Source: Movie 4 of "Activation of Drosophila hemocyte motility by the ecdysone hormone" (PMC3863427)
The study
The authors film hemocytes (blood cells, mostly macrophage-like plasmatocytes) inside larvae and prepupae and in primary culture, comparing shape, movement and cytoskeleton between stages, and test what the hormone ecdysone and its receptor do in them.

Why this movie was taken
It is the in vivo view of the white prepupal stage, about 1 h after puparium formation, without the dominant-negative receptor. Genotype w; pxn_GAL4-UAS_GFP; crq_GAL4-UAS_GFP: hemocytes are green. The intact animal was mounted on a slide with double-sided tape and imaged through the cuticle. Each frame is a projection of a Z-stack (slices listed as 4–6 "mm", presumably µm), one stack every 3 min; the printed clock runs from 00:00 to 42:00 (minutes). Single panel; scale bar 100 µm. In larvae, hemocytes are found in patches attached to the integument, the body wall.

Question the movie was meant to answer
How are hemocytes arranged at this stage, what shapes do they have, and do their positions or shapes change over the recording?

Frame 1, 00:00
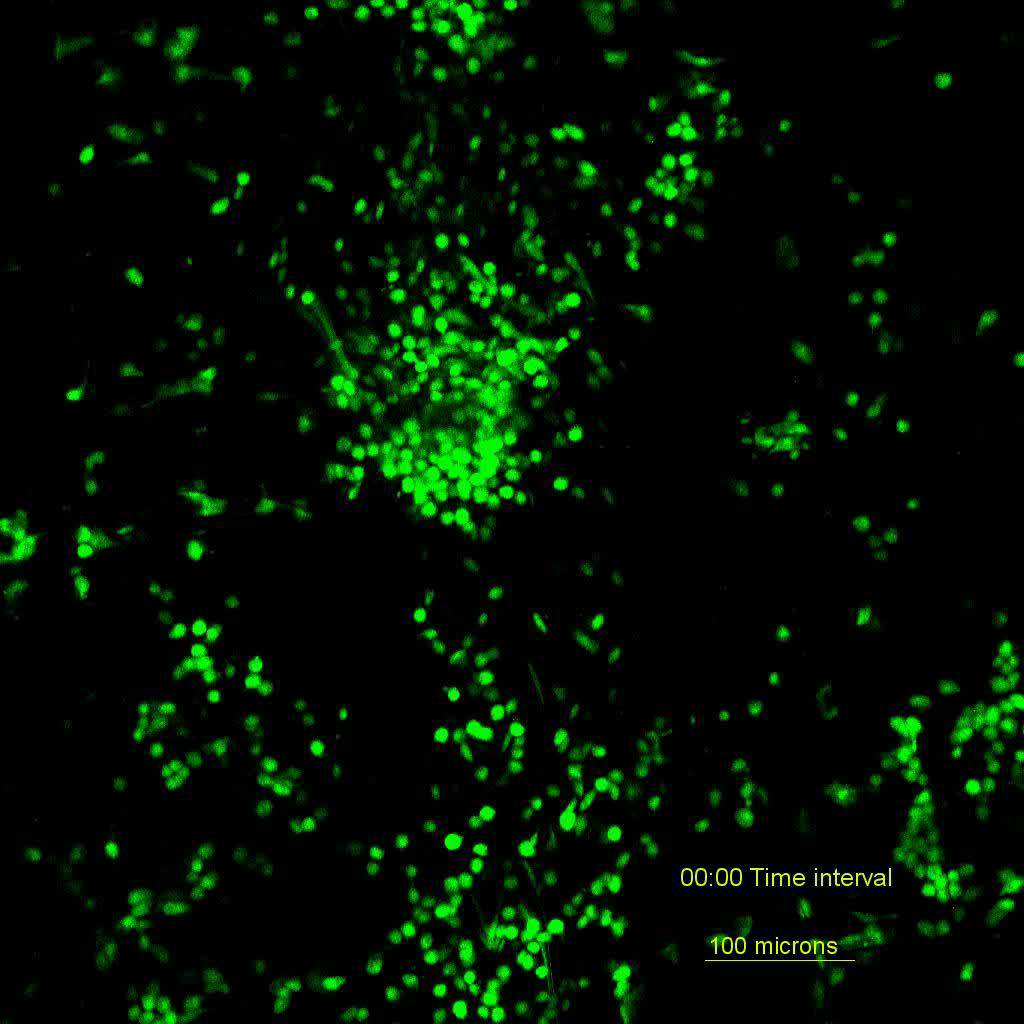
The labelled cells are hemocytes, mostly plasmatocytes, the fly's macrophages, expressing GFP through the peroxidasin and croquemort drivers. In larvae, many rest against the inner body wall in segmentally repeated patches, while others circulate in the hemolymph. Adhesion and cues from peripheral neurons are known to help hold the resident cells there. Around pupariation a pulse of ecdysone starts metamorphosis, and in other work hemocytes then leave these patches, spread and migrate, and engulf dying larval tissue. This movie asks how far that change has gone about 1 h after puparium formation, with ecdysone receptor function intact.

At the start, the hemocytes still keep a patch-like arrangement. A dense cluster lies probably on the midline, part of another sits along the same axis, and looser groups flank them, but many single cells occupy the spaces between, so the patches are not sharply bounded. Most cells are round and about 10 µm across, without visible broad lamellae, as expected of weakly spread cells. A minority are elongated or spindle-shaped, some lined up in strands, perhaps along muscle or other body-wall structures. Whether these are migrating, stretched or simply adherent, and whether the patches are dispersing, one frame cannot say.

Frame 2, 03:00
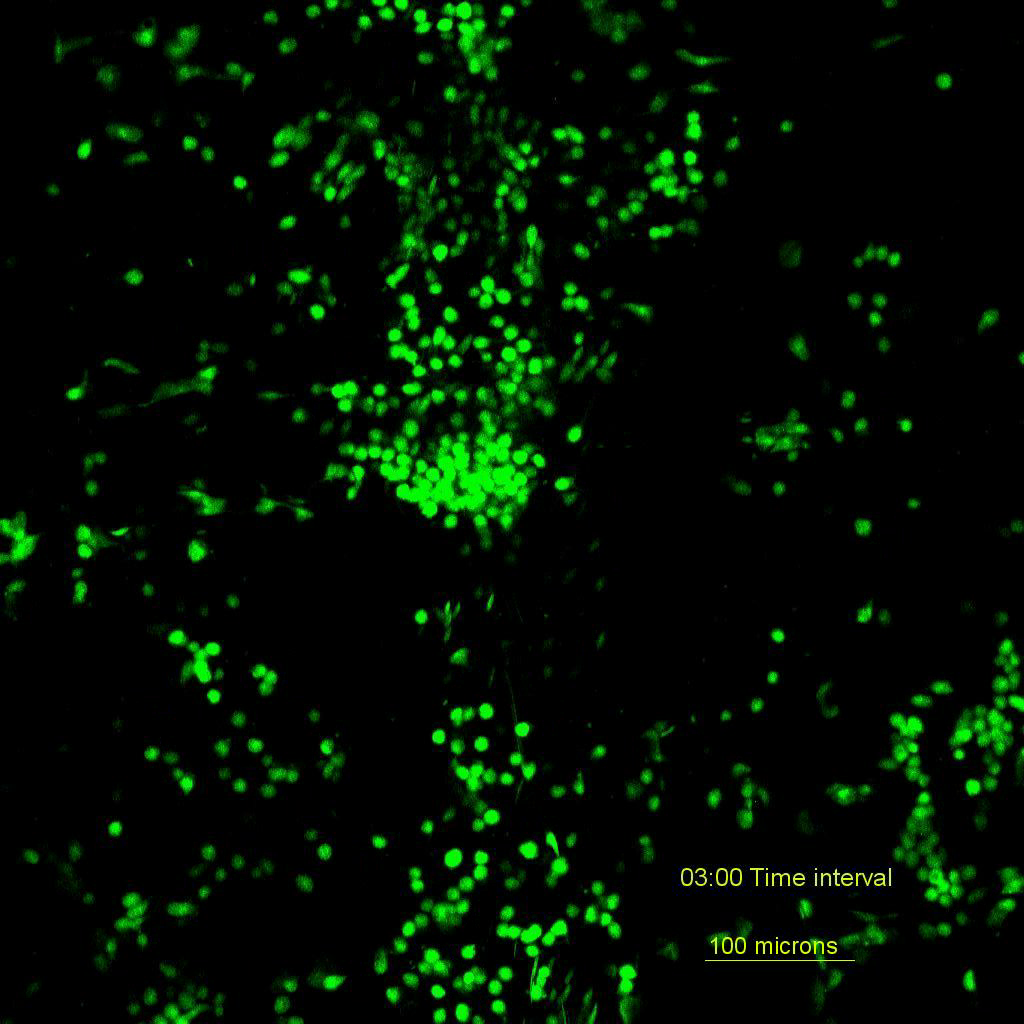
The midline hemocytes are loosely held and redistribute within one interval, while many lateral cells stay anchored. The front of the central cluster thins into scattered round cells and its rear stays densely packed; the midline cells behind it also take up new positions. Farther out, the spindle-shaped cells and a small lateral group keep nearly the same place and outline, so the whole animal did not simply shift.

So much rearrangement in 3 min, without visible lamellae or shared polarity, is more easily explained by passive transport than by crawling. Hemolymph, driven by heartbeat or body-wall contraction, probably carries weakly attached cells, though single cells cannot be followed across this gap and changes in depth may contribute.

One correction: the long strand beside the cluster has gone, and new parallel streaks appear elsewhere, so some elongated profiles may be cells or tissue moving during the Z-stack rather than stretched cells. The persistent lateral spindles are better evidence of true elongation.

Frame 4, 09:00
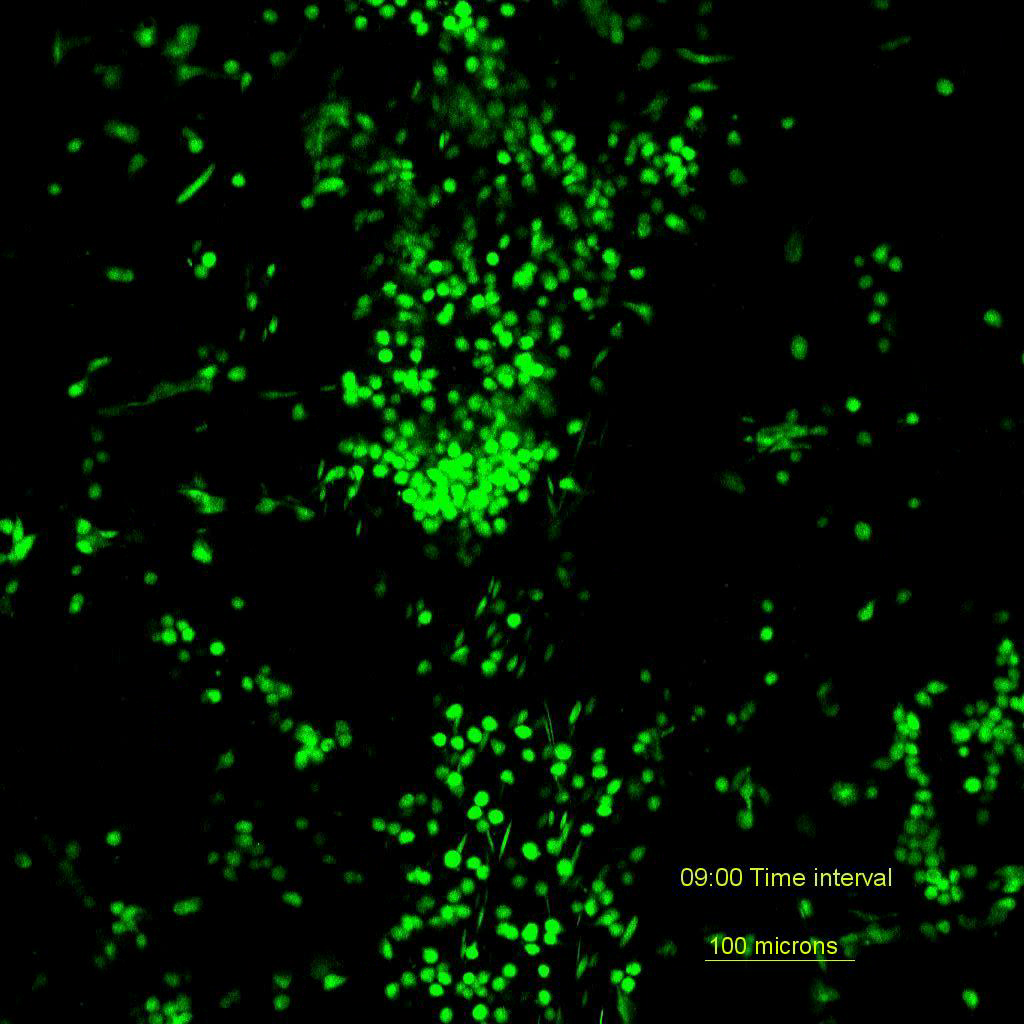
The midline hemocytes behave as an exchanging pool rather than a patch that steadily disperses. The sparse zone in front of the packed cluster has refilled with round cells, and more now lie along the midline behind it, while the dense core holds its place although its cells are rearranged. The thinning noted at 03:00 was therefore a fluctuation, not the start of release.

Thin slivers roughly parallel to the body axis, mostly absent at the cluster's edges at 03:00, now lie beside and behind it among cells that stay round. These are probably hemocytes carried past in hemolymph and distorted by scanning, which fits passive transport better than a switch to spindle shape.

The mobile pool is not confined to the midline: on one flank, loose cells have regrouped into small new clumps. Nearby branched and spindle-shaped cells, and the strands on the opposite flank, barely move, so adhesion still varies from cell to cell. Near the outer margin of the first flank, one small elongated cell advances about 9 µm rearward in 6 min, in the same direction at both steps, while the cells beside it hold still. At about 1.5 µm/min among fixed neighbours it is probably crawling. No general spreading is visible yet.

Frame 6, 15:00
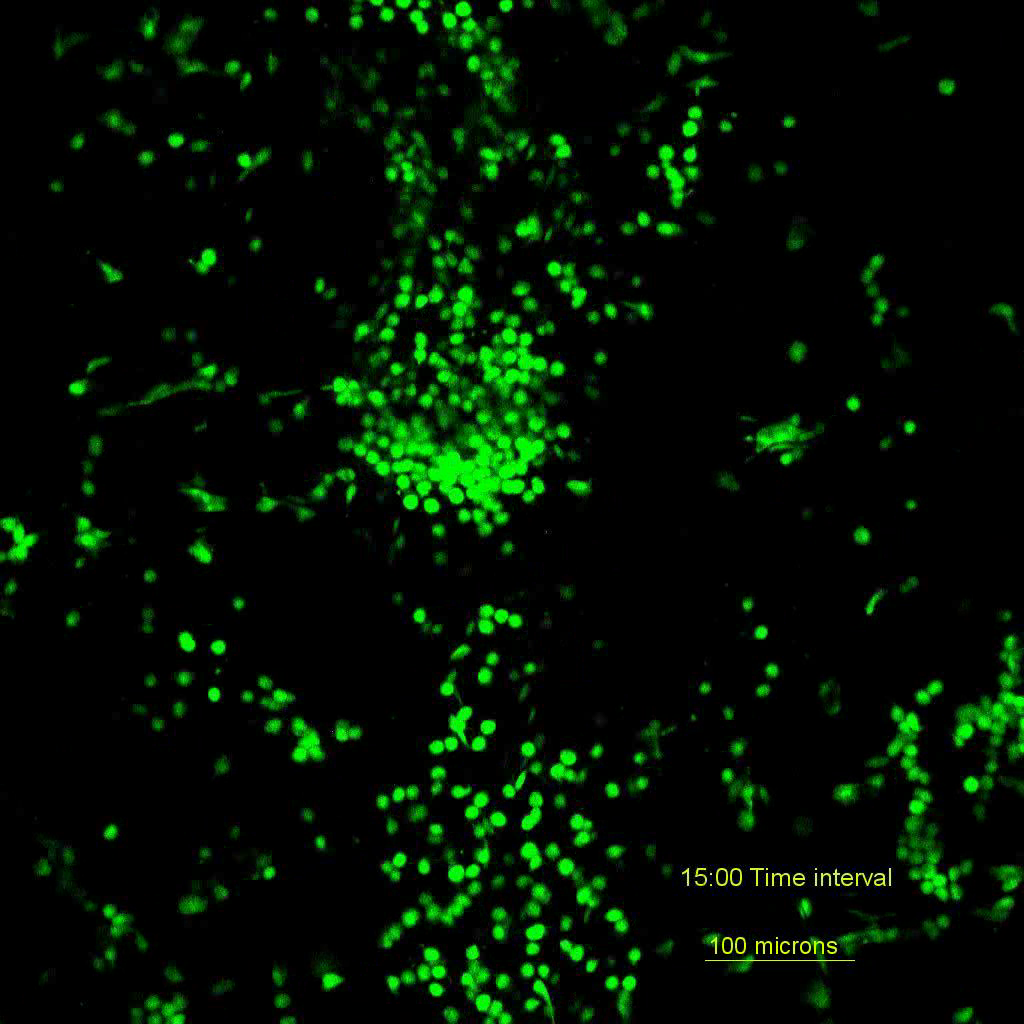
The midline hemocytes keep exchanging, but more of them now seem to be retained. Cells ahead of the packed cluster have become sparser, apart from a faint file leading toward it along one side at 12:00 and 15:00, while its front half has filled in with round cells, so the cluster looks fuller; whether those same cells moved back into it cannot be followed. During the last 3 min, several round cells at its rear edge, and a small clump at its side, hardly moved, so weak adhesion or crowding probably holds part of this patch. That qualifies the earlier picture of a core in constant rearrangement. The slivers have largely disappeared while round cells remain, supporting their reading as cells distorted by motion; flow was probably slower during this scan.

On the flanks, some of the new clumps have loosened again, so they were temporary. A few isolated cells changed outline nearly in place, from rounded to elongated or angular, and two of them stayed elongated. This may be local, active shape change, though rotation or replacement is possible. The small marginal cell goes on about 8 µm further rearward by 12:00, then slows to about 3 µm in the next 3 min and rounds up, so its crawl seems to be ending. Most hemocytes remain round, and no other cell yet shows such sustained movement clearly.

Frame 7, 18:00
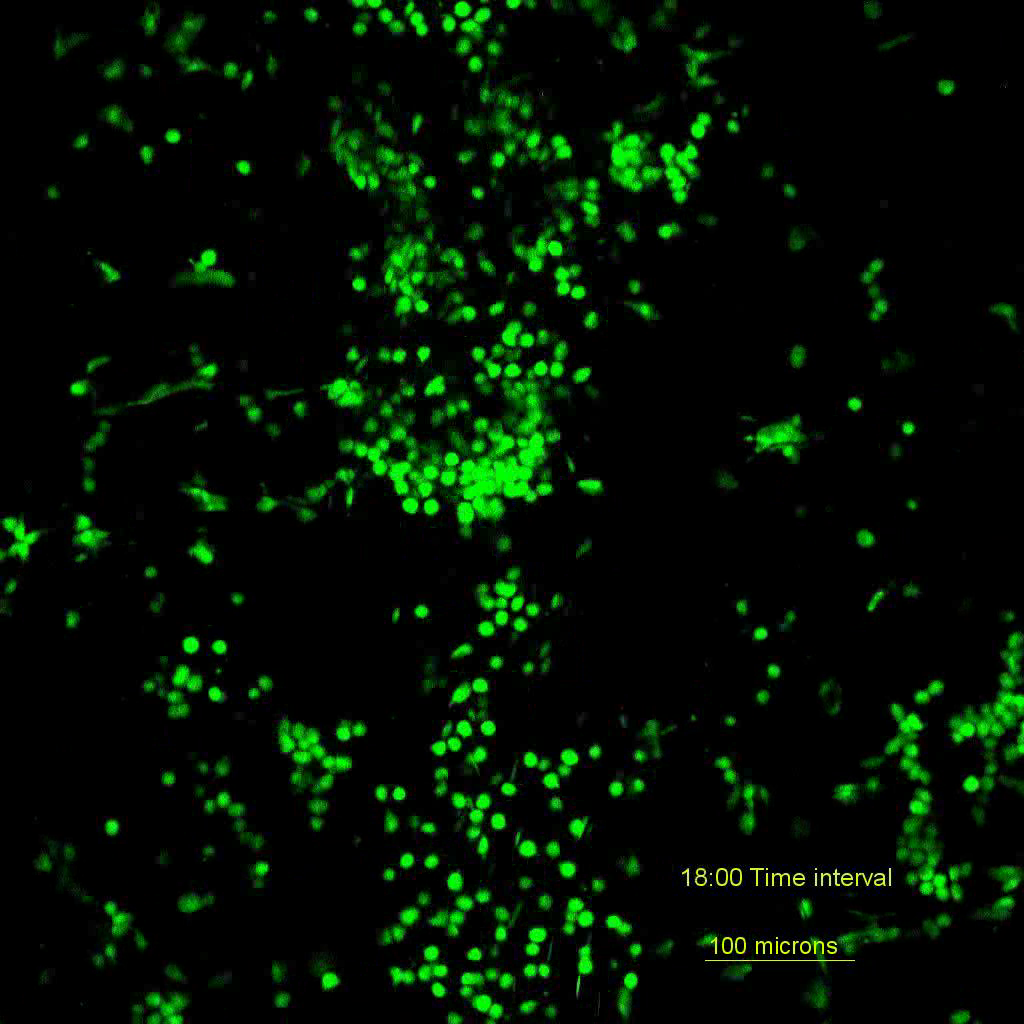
The midline hemocytes have redistributed again, so the fuller cluster noted at 15:00 was another fluctuation rather than lasting retention. Its front and middle have thinned, and the densest packing now lies toward one side of its rear. Ahead of it, new clumps have formed along both sides of the midline, and another has appeared on a nearby flank. So many cells arriving within 3 min, still mostly round, fits delivery by hemolymph or movement into the imaged depth, not division or coordinated crawling. Thin slivers are back among the midline cells behind the cluster, consistent with renewed flow during the scan.

Two round cells at the cluster's rear edge and the small clump at its side again hold their places, strengthening the case for local attachment. Loose cells on that flank have regrouped too, whereas the lateral spindles and opposite strands barely change. One blurred, elongated profile appears beside a stationary round cell; it could be spreading or a moving cell. General spreading is still not evident.

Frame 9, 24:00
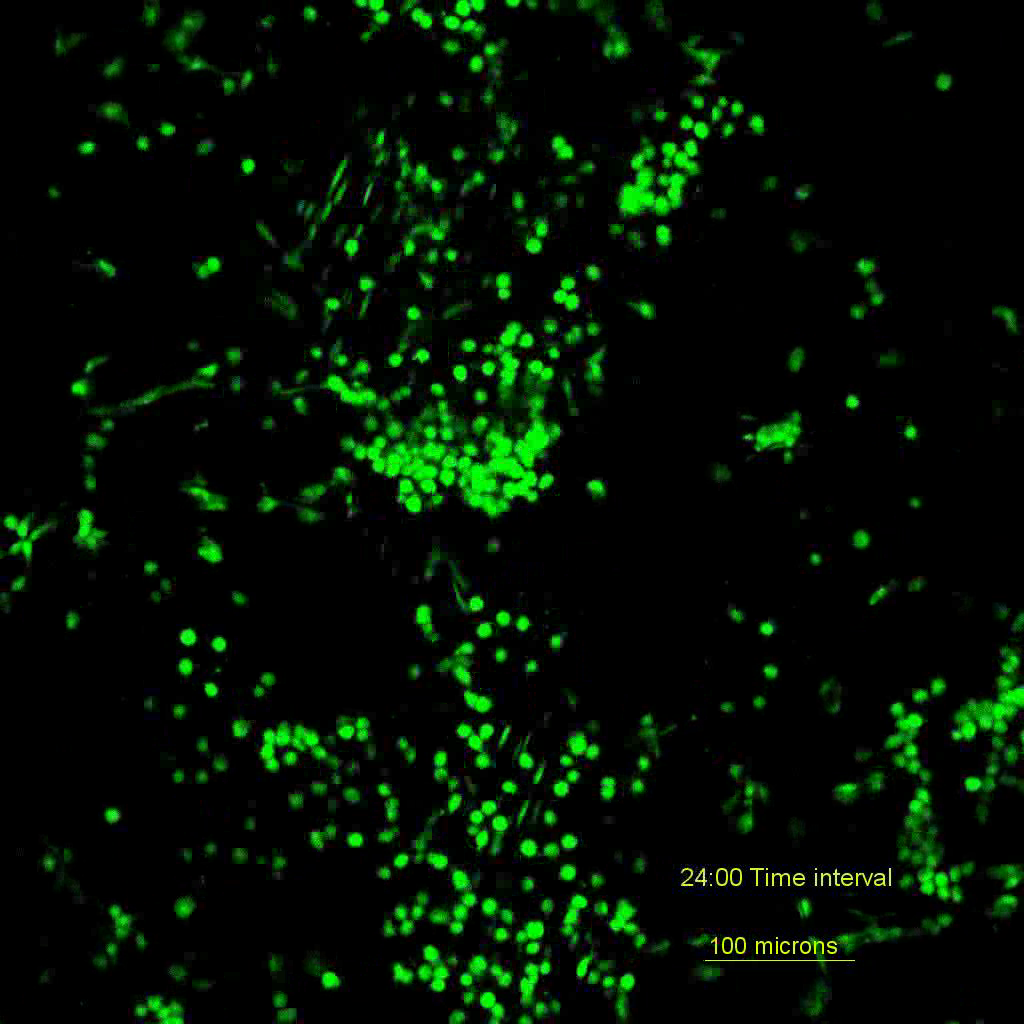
The midline hemocytes are still being redistributed, and the clumps seen ahead of the packed cluster at 18:00 were temporary. On one side they blurred into a faint band leading toward the cluster by 21:00, then gave way to scattered round cells and parallel slivers by 24:00. The slivers suggest faster hemolymph flow during this scan. Over the same 6 min the cluster's rear filled across its width; cells from that band may have lodged there, though none can be followed. The flank clump opposite loosened, then packed again slightly farther back.

Local attachment looks partial: one of the two round cells at the rear edge stays in place, but its partner is no longer identifiable beside it. An isolated elongated cell beside the cluster rounded nearly in place, perhaps retracting or rotating.

On the spindle-bearing flank, attached cells begin to move. The thick body on the long strand slides about 9 µm along it toward its outer end, and an angular cell near the spindles shifts about 5 µm toward the midline, while the spindles themselves stay. At the outer margin a small compact clump opens into elongated cells that radiate from one centre, as expected if its members are pulling away from one another. Slow, separate movements beside fixed neighbours fit crawling better than flow.

The blurred profile noted at 18:00 vanished by 21:00, so it was probably passing material rather than lasting spreading.

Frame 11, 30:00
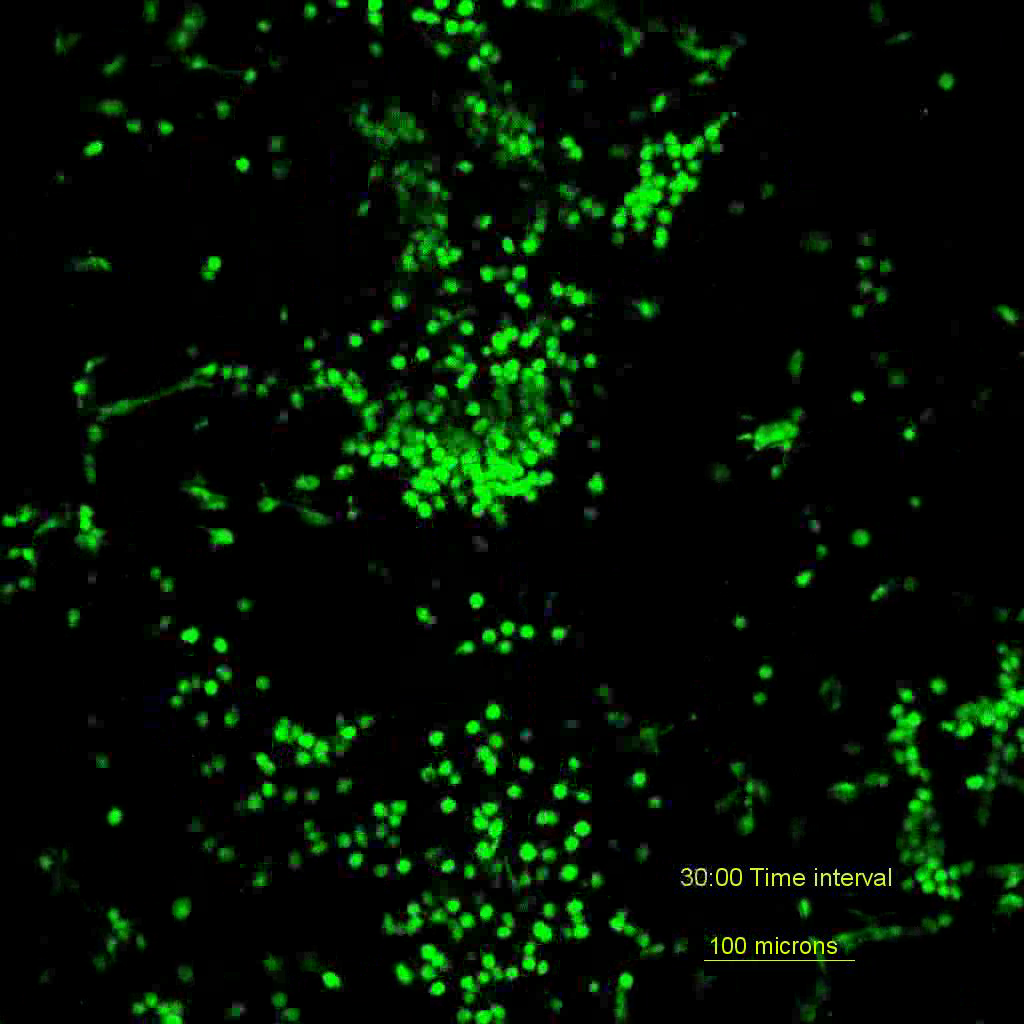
The midline hemocytes settle into a partly retained arrangement rather than scattering. The slivers ahead of the packed cluster are replaced by 27:00 with a faint, granular band of cells that is still there at 30:00, now with a broader dim patch beside it. A similar band appeared at 21:00 in this region, so hemocytes probably gather repeatedly along one route, or just below the best-focused depth. In the second half, round cells fill in ahead of the cluster while its rear stays dense. Thin streaks behind the cluster persist to 27:00, then mostly vanish, consistent with slower hemolymph flow.

Attachment shows again: one round cell beside the rear edge and another behind the cluster keep their places, and the flank clump reshapes without dispersing.

On the opposite flank, crawling becomes clearer. The angular cell shifts roughly 13 µm over two steps, about 2 µm/min, while its spindle-shaped neighbour stays. The thick body on the long strand has moved most of the way to the outer end, some 10–20 µm in 6 min, and leaves a thin tail behind, so this is probably a hemocyte travelling along a fixed path. At the margin the radiating cells separate and their shared centre empties, so this small clump is coming apart. Most hemocytes remain round.

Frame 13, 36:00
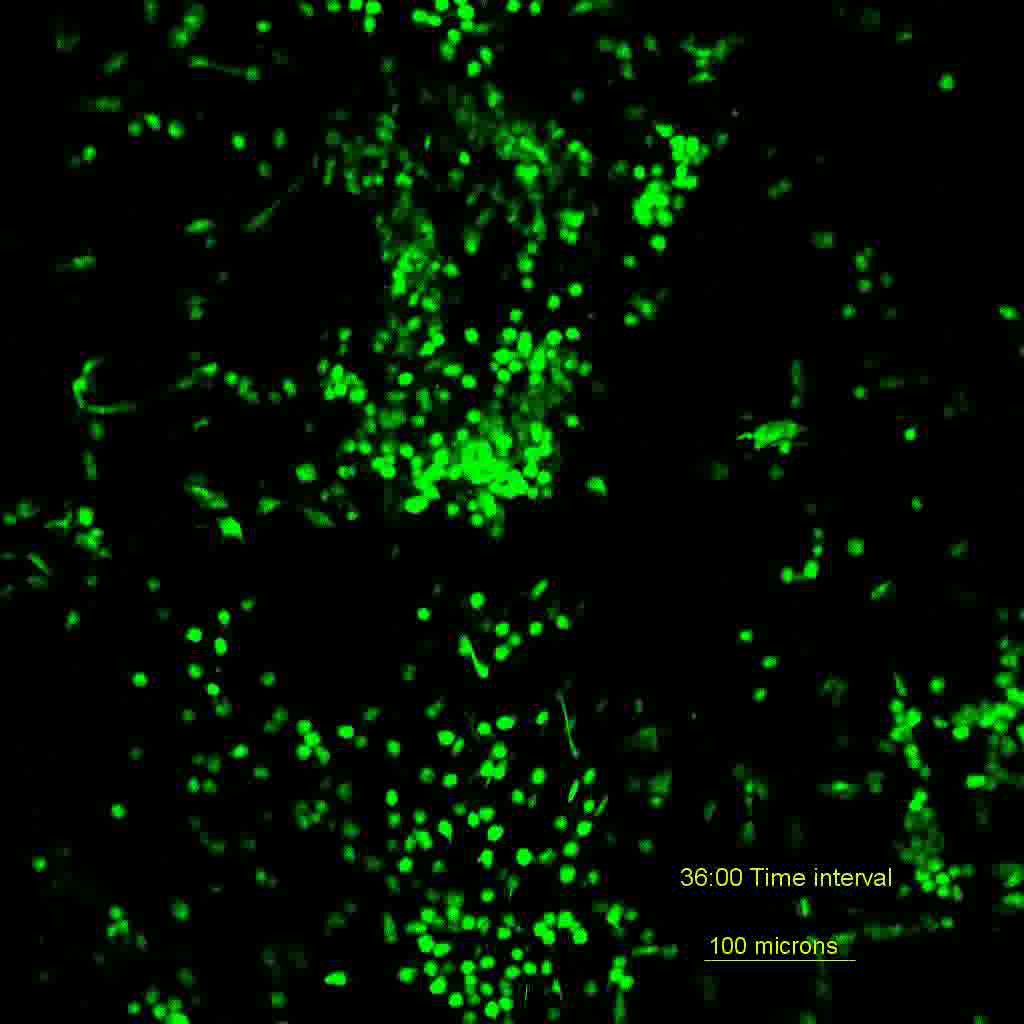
The midline hemocytes gather into two lanes ahead of the packed cluster. The faint band broke into scattered cells by 33:00, but by 36:00 cells fill both sides and leave the middle sparse. The paired clumps at 18:00 had a similar layout, so the lanes may trace hemolymph paths beside the dorsal vessel, though the vessel is not labelled. The cluster's rear thins on one side while its core stays packed, again retention alongside exchange.

Behind it, slivers return at 33:00; by 36:00 one thin profile is about 50 µm long, probably a hemocyte smeared by flow rather than a spread cell.

The angular flank cell advances about 9 µm more in 6 min beside stationary spindles, strengthening the case for crawling. On the nearby strand the middle has already vanished by 33:00 while the thick body continues outward, and by 36:00 that body lies against a round cell at the strand's outer end as a bright, curved profile. This is more like a crawling hemocyte drawing in its tail than a strand breaking, though two cells sharing one path remain possible. The marginal clump loses its centre completely, and its elongated cells now lie apart. Most cells remain round.

